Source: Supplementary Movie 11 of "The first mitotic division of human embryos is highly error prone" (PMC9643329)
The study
The authors film chromosomes with fluorescent labels in living human embryos donated to research, and compare them with unlabelled time-lapse movies of embryos from IVF/ICSI patients, to study how the earliest mitotic divisions proceed.

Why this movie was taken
Chromosomes cannot be seen in routine clinical imaging, so nuclei visible in clinical movies are used as a proxy. This is one clinical treatment embryo (embryo 46), filmed in the IVF clinic in an EmbryoScope incubator with Hoffman modulation contrast. There is no fluorescent marker or dye and no experimental treatment; grey levels show optical relief only. Single panel, one embryo in its well (label Well 5). Images are collected about every 10 min; the printed clock at lower right is in hours, 18.1 h to 37.1 h. There is no scale bar; the paper gives a human zygote as about 115 µm across.

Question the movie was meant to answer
As the embryo develops, when are nuclei visible, and what are their number, size and position in each cell?

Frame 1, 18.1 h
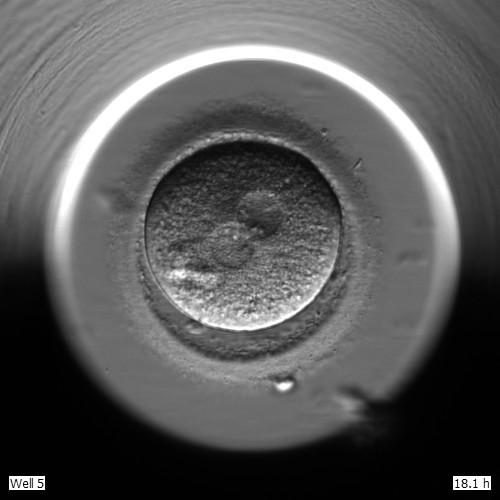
This is a human zygote, a single very large cell inside its glycoprotein coat, the zona pellucida. After fertilisation, maternal and paternal chromosomes are packaged in separate pronuclei, which replicate their DNA while microtubules bring them together. In other human zygotes, chromatin and nucleolar precursors often gather where the pronuclei face each other. Both envelopes then break down, the two genomes meet on the first spindle, and each daughter cell should rebuild one nucleus. Because chromosomes are invisible here, the movie asks how many nuclei form in each cell, and when, where and how large; extra or small nuclei would hint at chromosomes left outside the main mass.

At 18.1 h the zygote is in interphase, before its first mitosis. Two pronuclei lie side by side near the cell centre, visible because their smooth interiors exclude the granular organelles around them. Each is roughly 25 µm across, judged against a 115 µm zygote; one is crisply outlined, while the other is fainter, probably lying at a different focal depth. They appear to touch or overlap, so migration is largely complete. Small grains near their interface could be nucleolar precursors or cytoplasmic organelles. The cell is round with no furrow, and a small body in the gap beneath the zona may be a polar body. Parental origin and replication state cannot be read from this image.

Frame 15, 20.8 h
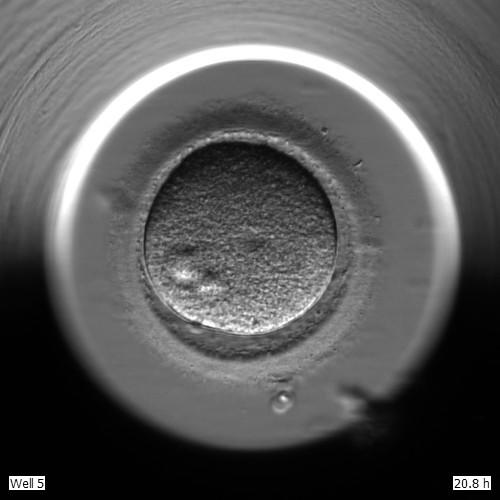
The zygote has left interphase and entered its first mitosis: both pronuclei have disappeared. They persist side by side until 19.8 h, the one farther from the two bright clumps losing contrast gradually. That pronucleus is almost lost by 20.0 h while its partner is still outlined; the partner loses its edge by about 20.1–20.3 h, and neither remains at 20.5 h. This short stagger could mean slightly asynchronous breakdown, or one pronucleus leaving focus first. The clumps stay visible, so a general loss of focus is an unlikely explanation for losing both. The clumps are shaded the opposite way to the pronuclei, so they are dense bodies and not nuclei; they could be gathered organelles or polar bodies pressed against the cell.

The small grains stayed within the persisting pronucleus, on the side facing its partner, then vanished with it, so they were more likely nucleolar precursors than cytoplasmic organelles. Underneath, CDK1–cyclin B activity probably disassembled the lamina and envelopes, letting granular cytoplasm fill the space and microtubules reach the condensed chromosomes. A faint smooth patch near the cell centre from about 20.1 h may mark the forming spindle, though this is uncertain. The cell is still round, without a furrow.

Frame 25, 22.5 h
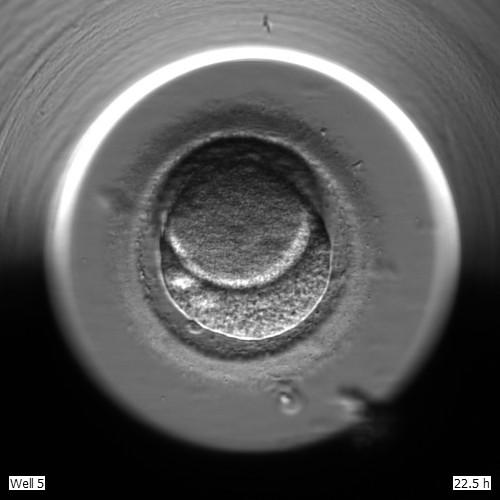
The zygote has furrowed into two cells: it is one round cell until 22.3 h and two overlapping blastomeres by 22.5 h, so furrowing took about 10 minutes. The roughly two hours since pronuclear loss would have covered spindle assembly, chromosome alignment and anaphase; other human embryos take about 2.4 h from pronuclear loss to two cells (PMC4074839). None of these steps is resolved here, although a small smooth patch stayed near the cell centre until 22.3 h, perhaps organelle-poor spindle cytoplasm. The cortex flattened slightly on one side around 21.1–21.3 h, and by 22.3 h the cell had narrowed from about 111 to 103 µm and rounded again, perhaps through rising actomyosin tension, but no furrow persisted. Probably the anaphase spindle then activated RhoA at the equator, and an actomyosin ring closed between the separating chromosome sets. Final abscission cannot be seen.

The daughters lie partly over one another, so the division plane is tilted to the view. The more exposed outline is roughly 83 µm across and its partner about 99 µm wide, compatible with a near-equal split if the cells are flattened. The two bright clumps lie at the margin of the partner. Neither blastomere shows a nucleus yet; envelopes may still be reforming, or nuclei may be too small or out of focus, so segregation accuracy cannot be judged.

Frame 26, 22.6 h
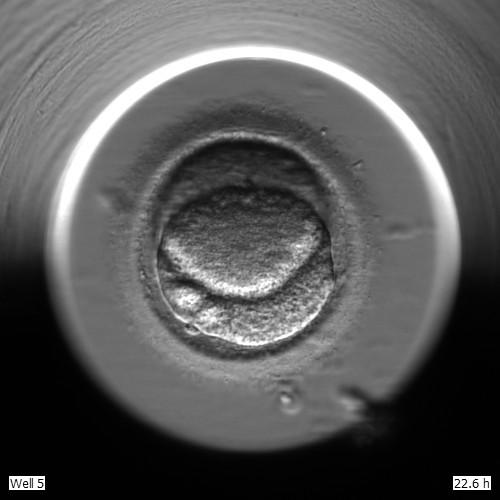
The two new blastomeres are still reshaping right after furrowing and are settling over one another. Over about 10 minutes the partner's upper border comes into view across the more exposed cell, so that the area where the two overlap now looks like a wide, shallow oval. The exposed cell's own far edge most likely has not moved, because an outline stays close beneath the zona. Its cytoplasm beyond the partner looks smooth and poorly granular, probably because it lies out of focus. The other cell's outer margin becomes less smooth, with shallow ripples beside its two clumps. This probably reflects the cortex after the contractile ring: as CDK1 activity falls, actomyosin tension drops and redistributes, letting the cells deform against each other and the zona. Rolling or tilting of the pair, or residual furrow contraction, could also bring the partner's border into view.

Neither blastomere shows a nucleus yet. That fits envelopes still assembling around the chromosomes, so the absence says nothing about segregation errors.

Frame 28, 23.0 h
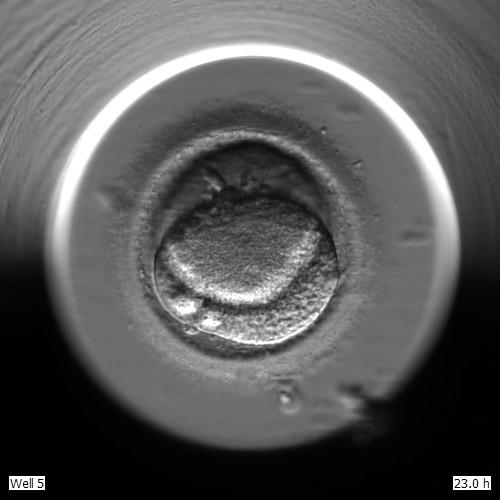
The two blastomeres are still settling after furrowing, and their surfaces near the contact have become active. The overlap zone widens slightly across the zona and the partner's rippled margin smooths, apart from a dent beside the small body there. This fits cortical actomyosin relaxing and redistributing after cytokinesis.

By 23.0 h, short projections and a small dark bump stand just beyond the partner's border, seen against the smooth cytoplasm of the exposed cell; they were not distinct at 22.8 h. They probably lie in the groove between the two cells, where they could be membrane threads left as the cells drew apart, or cortical blebs and early fragmentation. A polar body coming into focus could also contribute.

The two bright clumps at the partner's margin sharpen, as would follow a small change in cell position or focus. Neither has the smooth, organelle-free interior of a nucleus, and no nucleus is visible in either cell.

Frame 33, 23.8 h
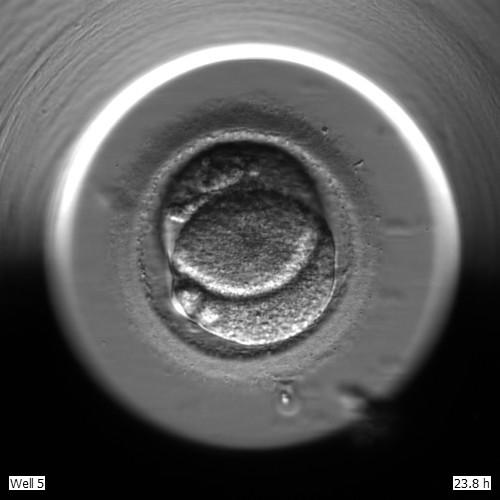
The two blastomeres are sliding against each other while material collects along their border. Between 23.0 and 23.8 h the overlap zone narrows on the clump side, leaving a clear strip there, while the opposite flank moves little; the exposed cell's outer edge still lies near the zona. The projections beside the partner's border merge by about 23.3 h into a grainy band, which then extends along that border toward the clump side. This progression makes a single polar body coming into focus an unlikely explanation; more probably, cortical blebs or retraction threads are breaking up into small fragments. Whether they have detached from the cell cannot be seen.

The narrowing suggests that simple relaxation is not the whole story: actomyosin tension may be rounding the cells again, although rotation could explain it too.

The outer of the two clumps now sits in a rounded bulge at the partner's margin, with a bright rim facing the zona. It could be a bleb or forming fragment, or a separate body such as a polar body indenting the cell. Its bright contents do not resemble a nucleus, and neither blastomere shows a clear one over an hour after furrowing.

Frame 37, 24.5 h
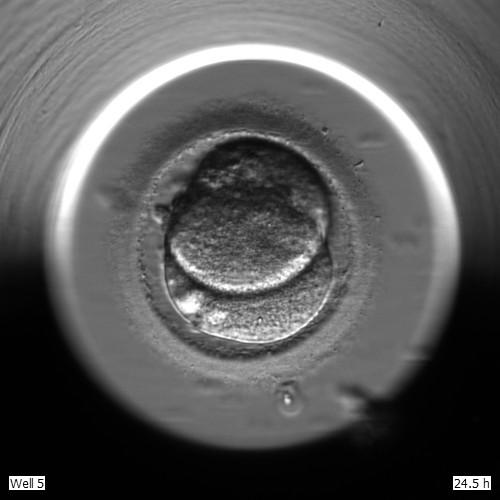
The two blastomeres are rounding into more distinct spheres. Between 24.0 and 24.3 h the cell without the clumps pulls one shoulder away from the zona while its opposite flank moves outward, sharpening the cleft there. Such opposite movements suggest rolling or shifting as well as cortical actomyosin tension rounding the cell.

The withdrawn shoulder shows this cell's full outline, reaching from the zona to the far side of the overlap, and the grainy band lies within that outline. The band is therefore on or against this cell, probably in the groove where the partner's border passes over or under it.

A small dark body becomes distinct against the zona by 24.3 h, where the shoulder withdrew. It could be a shed fragment or a previously hidden polar body.

At the partner's edge the bulge flattens into a smooth margin with both clumps against its inner side. A retracting bleb would do this, and so would a separate body being covered again as the cell rolls. Neither cell shows a clear nucleus about two hours after furrowing; overlap could hide one.

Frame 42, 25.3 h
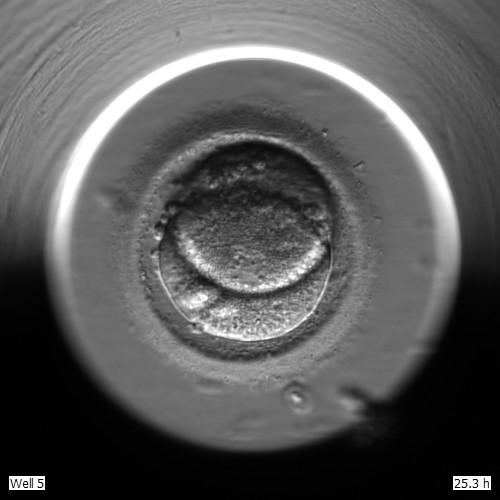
The two blastomeres are settling back against each other while small round bodies collect around their contact zone. The clump-free cell first shifts further sideways, deepening the cleft on that side until about 24.8–25.0 h. The pair then realigns, so that by 25.3 h this notch is almost flush and the opposite shoulder spreads back toward the zona. The rounding into distinct spheres was therefore temporary; rolling within the zona and falling cortical tension could both contribute.

The single dark body in the far cleft becomes a pair of rounded bodies by about 24.8 h and a short string by 25.3 h. Similar ones appear at the opposite cleft, and the grainy band resolves partly into beads. A lone polar body cannot explain so many; probably these are cortical blebs or tiny cytoplasmic fragments, although detachment is not visible and some beads could be internal vesicles.

The two clumps stay in place beside the partner, the brighter one looking more diffuse, which a small tilt or focus change would explain. No nucleus is clearly outlined in either cell, nearly three hours after furrowing; the overlap is only beginning to show faint smoother areas.

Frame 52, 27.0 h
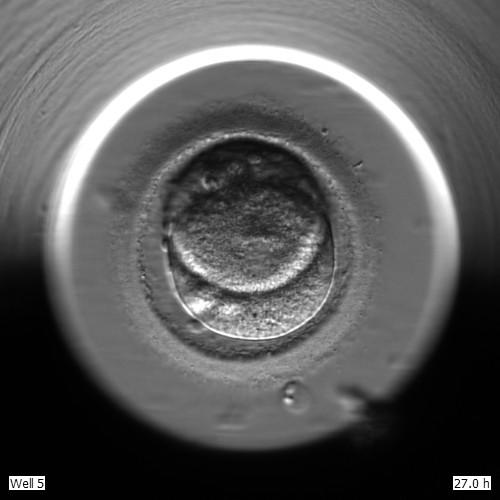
The two blastomeres are quietening at the surface and rebuilding nuclei as they enter interphase. From about 25.6 h, and clearly by 26.3–26.6 h, rounded smooth areas emerge in the overlap, shaded as the pronuclei were: light along one side and dark along the other. One, roughly 25 µm across, lies near the centre of the clump-free cell; its dark lower edge meets the bright upper edge of a second area nearer the centre of the clump-side cell. They are most likely one interphase nucleus in each cell, still growing or coming into focus more than three hours after furrowing. The second area has an uneven edge and could be more than one nucleus. Envelopes are faint, so number is uncertain, and crossing cell folds could add to the pattern.

Meanwhile the beads beside both clefts thin out, mostly by about 26.1 h, leaving only a few small bodies on the clump side. Retracting blebs would explain this, though some may have left focus. The grainy band does not clear: it coarsens into a few larger rounded bodies that remain against the clump-free cell, so these may be lasting fragments or vesicles. The clump-side cell's flank draws in from the zona while its opposite side moves slightly outward, suggesting a small shift. Both clumps remain compact.

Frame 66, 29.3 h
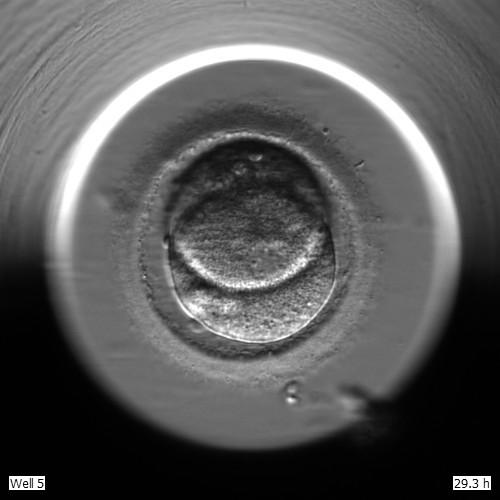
The two blastomeres are in interphase, with little change in shape over more than two hours and nuclei visible in the overlap. In other human two-cell embryos nuclei persist from the first mitosis until the second (PMC13490168). Neither cell starts a furrow, and no new blebs or fragments appear.

The smooth area near the centre of the clump-free cell, about 25 µm across, keeps its place throughout, as a single interphase nucleus would. Nearer the centre of the clump-side cell, the second area separates from about 27.7 h into two patches side by side: one about 20 µm across and a smaller one about 10–13 µm. Both carry the same light-to-dark shading as the pronuclei did. This makes an extra small nucleus probable, perhaps a micronucleus built around chromosomes left outside the main mass; in other human embryos a lagging chromosome at the first anaphase can form one (PMC11199590). The envelopes stay faint, and overlap prevents certain assignment of the small one to either cell.

The two clumps stay distinct until about 28.1 h, then lose contrast while keeping their place, which fits a small focal or positional shift. The row of rounded bodies on the clump-free cell persists.

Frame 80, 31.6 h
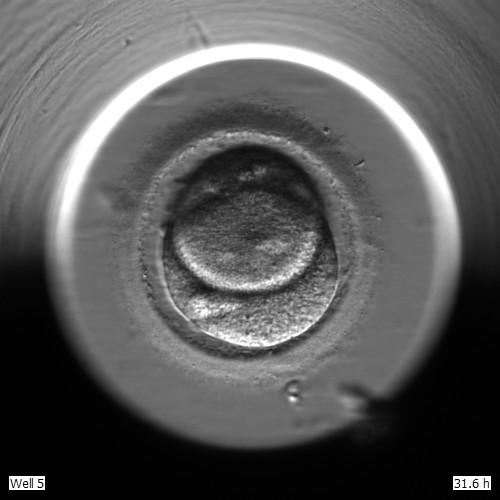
The two blastomeres stay in interphase for most of this interval, holding their nuclei in place, then the pair begins to shift near its end. The single large smooth area in the clump-free cell persists to 31.6 h. In the other group, the larger patch, about 20 µm across, becomes the clearest by about 30.1 h, with part of a curved lower edge, and is still bright at 31.6 h. The smaller patch beside it, about 10–13 µm, is separate from about 30 h and drifts away from its neighbour toward the overlap's far rim after about 31 h. Their shading matches the pronuclei rather than the dense clumps, so gathered organelles are a less likely explanation. One nucleus in one cell, and a main nucleus plus a micronucleus in the other, is the best reading; complete envelopes are not resolved, and the small one's cell is uncertain.

The clump-free cell's far shoulder starts drawing away from the zona by about 30.8 h, most clearly between 31.3 and 31.6 h, while the partner broadens slightly toward the zona on its own side. This paired movement suggests the embryo sliding or tilting; rising cortical tension ahead of mitosis could add to it, but no furrow forms. The clumps stay in one place beside the partner.

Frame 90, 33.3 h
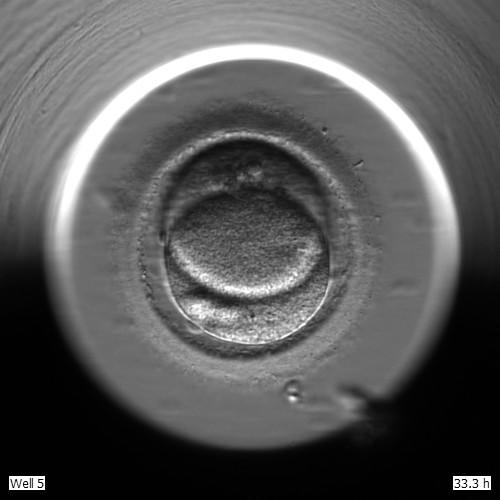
The two blastomeres are probably leaving interphase one after the other, although no furrow has formed. In the clump-free cell the single large nucleus-like area vanishes between 31.6 and 31.8 h, while the 20 µm area nearer the clump-side cell's centre keeps its contrast for more than another hour. The small patch drifts to the rim of the overlap and fades from about 31.8 h, so whether it broke down or left focus is unclear. The larger remaining area becomes more diffuse, is still a faint rounded patch at 33.0 h and is gone by 33.1–33.3 h, leaving even cytoplasm. Such abrupt, separate losses fit CDK1 dismantling each envelope at mitotic entry, with the clump-side cell about 1.3 h behind. The pair also shifted around 31.6 and 33.3 h, so movement out of focus could contribute.

Until about 32.8 h the cells change little otherwise, with the clump-free cell slowly regaining its place against the zona. By 33.3 h its shoulders spread outward while the other cell narrows on the flank opposite the clumps, so the pair becomes more evenly rounded and the overlap broadens. Rising cortical actomyosin tension before mitosis could contribute, but sliding or tilting alone could do the same.

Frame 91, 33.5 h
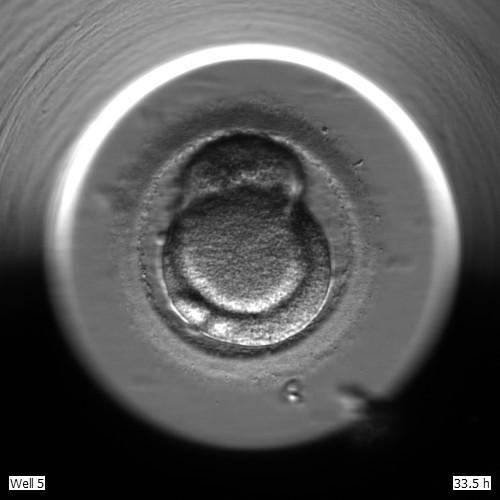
The clump-free blastomere appears to be starting the second round of cleavage. Within about 10 minutes its flanks pull in from the zona and a waist forms, deeper on the side opposite the small body at the cleft, where a bright fold runs inward. The part overlying its partner rounds up at the same time, giving two similar-sized lobes on either side of the waist. This fits RhoA-driven actomyosin closing a ring between separated chromosome sets, although the waist could partly be the existing cleft between the blastomeres, exposed as the cell withdraws; separation is not yet visible.

About 11 hours after first cleavage, the timing is normal for human embryos. The furrow comes about 1.7–1.8 h after the single large nucleus-like area in this cell was last lost from view, similar to the two hours or so between pronuclear loss and the first furrow, which supports reading that loss as envelope breakdown. The area lost at 33.0–33.3 h is then more likely the partner's. The partner shows no furrow and the two clumps beside it stand apart again, so the divisions seem asynchronous. No nucleus is visible.

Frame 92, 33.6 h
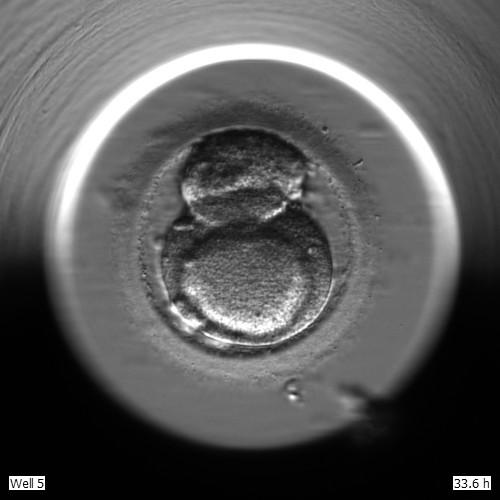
The clump-free blastomere appears to have cleaved fully across, so the embryo now looks like three cells, though abscission cannot be judged. Within about 10 minutes the far lobe gains its own curved lower edge and the other lobe shifts away toward the clumps, leaving a lens-shaped overlap between the far daughter and the undivided partner. Opposite movement of both lobes supports the furrow reading and makes mere exposure of the old cleft less likely. Probably the actomyosin ring has closed and the daughters are rounding up as they push apart.

The far daughter broadens toward the zona, while its sibling flattens slightly against the partner. The two clumps are squeezed into a thin strip at the partner's margin, the outer one now reaching beyond the cell edge, which suggests that they lie outside the cell. Small beads gather at the cleft, possibly blebs or membrane pinched at the furrow. A tiny vesicle, far too small for a main nucleus, appears near the partner's margin and could lie in either overlapping cell. No nucleus is outlined, as expected so soon after anaphase. The partner shows no clear furrow.

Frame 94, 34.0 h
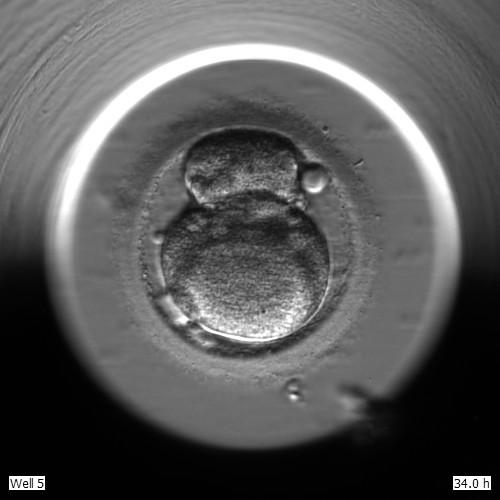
The daughters of the second cleavage are now pressing together. The far daughter narrows, drawing its flank on the bead side away from the zona. Its lens-shaped overlap with the cell below is lost by 34.0 h, leaving a broad contact where the lower cell bulges into it. Cortical actomyosin tension and shifting of the cells could both produce this. The sibling's rim over the partner also blurs, so three cells remains the best reading but is harder to confirm.

A smooth round body about 15 µm across appears beside the withdrawing flank by 33.8 h and persists. It is too large to be one of the earlier beads, and could be a bleb, a fragment or a polar body exposed as the cell moved.

The two bright clumps now lie flattened between the cell margin and the zona, outside the blastomere, so they are probably polar bodies or fragments. The tiny vesicle is no longer distinct, and no nucleus is outlined.

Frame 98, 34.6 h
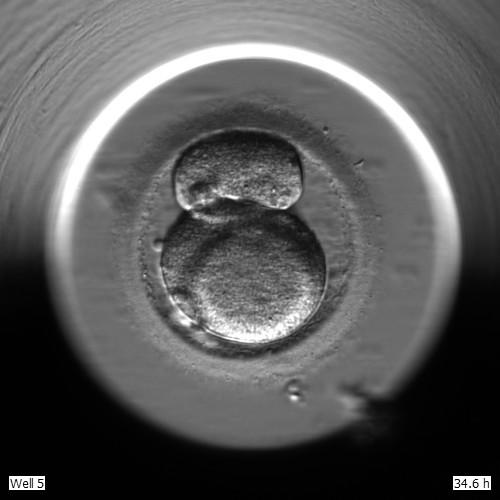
The far daughter is spreading back out and smoothing its surface after cleavage. The smooth round body beside its flank slides into the cleft and flattens against the cell by 34.1 h. By 34.3 h it is gone, just as that flank has bulged outward into the space it occupied. This favours a bleb over a fragment or polar body: cortical actomyosin probably reassembled beneath its membrane and drew the cytoplasm back, although the body could have slipped behind the cell. The flank then settles into a smooth, blunter edge.

Below it, a curved inner rim becomes clearer from 34.1 h and persists, as if one rounded cell lies almost directly over another. That strengthens the three-cell reading, though shading at a single cell's edge could mimic it. Neither of these cells shows a furrow.

A dark, uneven patch near the contact in the far daughter lasts from 34.1 to 34.6 h. It lacks a smooth, enclosed interior, so gathered organelles or a surface fold are likelier than a nucleus, about an hour after furrowing.

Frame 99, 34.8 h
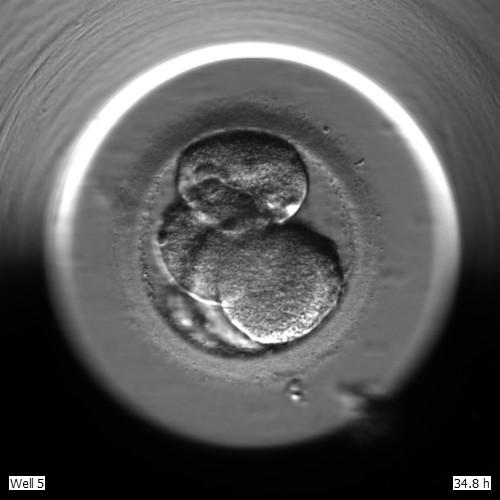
The clump-side partner is probably starting its own cleavage, a little over an hour after its neighbour. Within about 10 minutes its smooth, round outline breaks into two lobes: a sharp notch with a short inward crease opens on the side facing the clumps, while the opposite flank bulges toward the zona. An actomyosin ring closing between separated chromosome sets would fit this speed, and four cells would follow. The furrow comes about 1.7 h after the last nucleus-like area faded, close to the delay seen in the clump-free cell, which supports giving that area to this cell. However, the neighbour's daughter lying over the partner could simply have slid sideways, exposing an existing boundary, so the count remains three or four.

The far daughter becomes rounder and now overlaps the lower cells, leaving an irregular dark zone, as if it is being pushed from below. A small dark spot there has no clear envelope, and no nucleus is outlined elsewhere.

As the cells withdraw, the clumps stay behind in the widened gap beside a pale elongated body. They therefore clearly lie outside the blastomeres, most likely as polar bodies or fragments.

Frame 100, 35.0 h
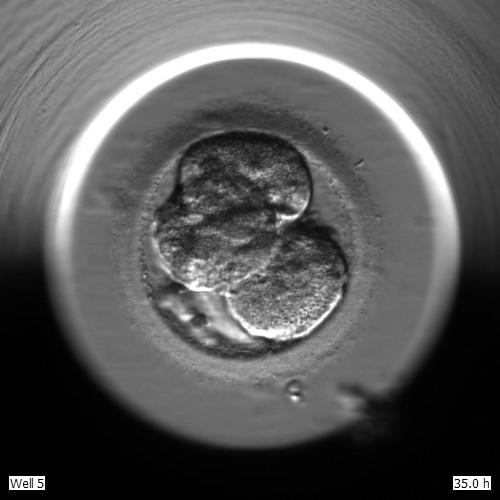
The clump-side partner's furrow now appears to have crossed the cell, making four cells the likeliest count, although only three lobes are clearly outlined. Within about 10 minutes, the short crease at the notch lengthens into a curved boundary reaching the cleft below the far daughter. It separates a rounding lobe beside that cleft from a broader one that bulges against it; partial overlap may make the first look smaller than it is. This fits an actomyosin ring closing between separated chromosome sets, but the broader lobe could include the neighbour's other daughter, sliding over and exposing an existing contact.

The far daughter's overlap with the cells below loses its clear rim and gives way to streaky folds, while its edge at the cleft curls inward into a tight crease. The cells are probably being pushed into new contacts as their cortices contract and round up. The clumps and pale body stay in the gap outside them.

No smooth, enclosed nucleus is visible; the folds could hide one, and any newest daughters may still be rebuilding envelopes.

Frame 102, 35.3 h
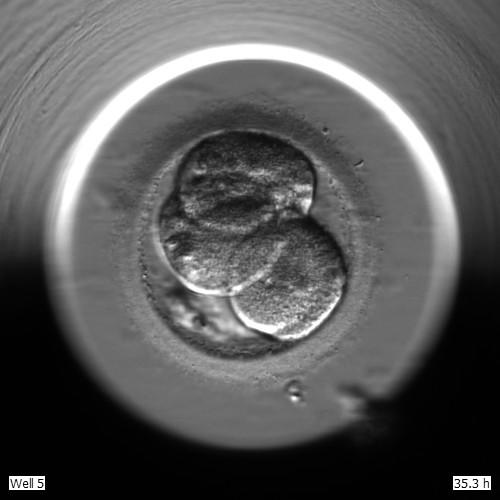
The blastomeres are relaxing after furrowing and spreading back against one another. By 35.1 h the far daughter's tight curl at the cleft has opened, and by 35.3 h its flank meets the cell at the cleft at a simple sharp notch, while its opposite shoulder spreads toward the zona. The broader lobe exchanges its uneven margin for a smooth curve. Probably cortical actomyosin tension is evening out as the cells leave mitosis, letting adhesion enlarge their contacts.

The boundary between the two lower lobes sharpens into a continuous arc, supporting separate cells that partly overlap. A lens-shaped zone with a clearer lower rim also replaces the streaky folds beneath the far daughter, so those folds were probably overlapping cell edges. Still, only three outlines can be followed; a fourth cell may lie within this overlap, but the count remains unproven.

The lens is grainy and matches crossing cell margins, so it is not a nucleus. A small dark, grainy spot at the broader lobe's outer margin lacks an envelope, and no nucleus is readable in any cell.

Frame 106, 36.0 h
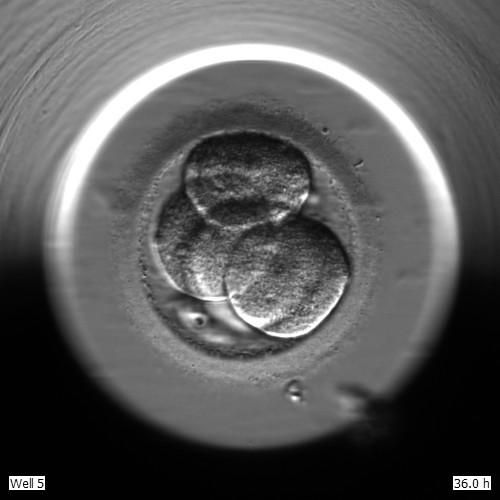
The blastomeres are rounding up and settling into a compact, overlapping cluster, and four cells are now much better supported. The far daughter's lower flank draws in until, by 36.0 h, it forms an almost complete oval. The cell at the cleft gains a continuous rim across the broader lobe, so it is a nearly full sphere that overlap had partly hidden. Within the broader lobe, an inner curved edge appears by 35.6 h, is sharpest at 35.8 h and persists more softly. This is probably the margin of a fourth cell lying over or under another, though a cortical fold could mimic it. Cortical actomyosin tension probably rounds each daughter, while sliding brings hidden boundaries into view.

The grainy lens keeps its place where the far daughter overlaps the cells below, as crossing margins would. No cell shows a smooth, enclosed nucleus; overlap and focus may hide them, so nuclear number remains unreadable.

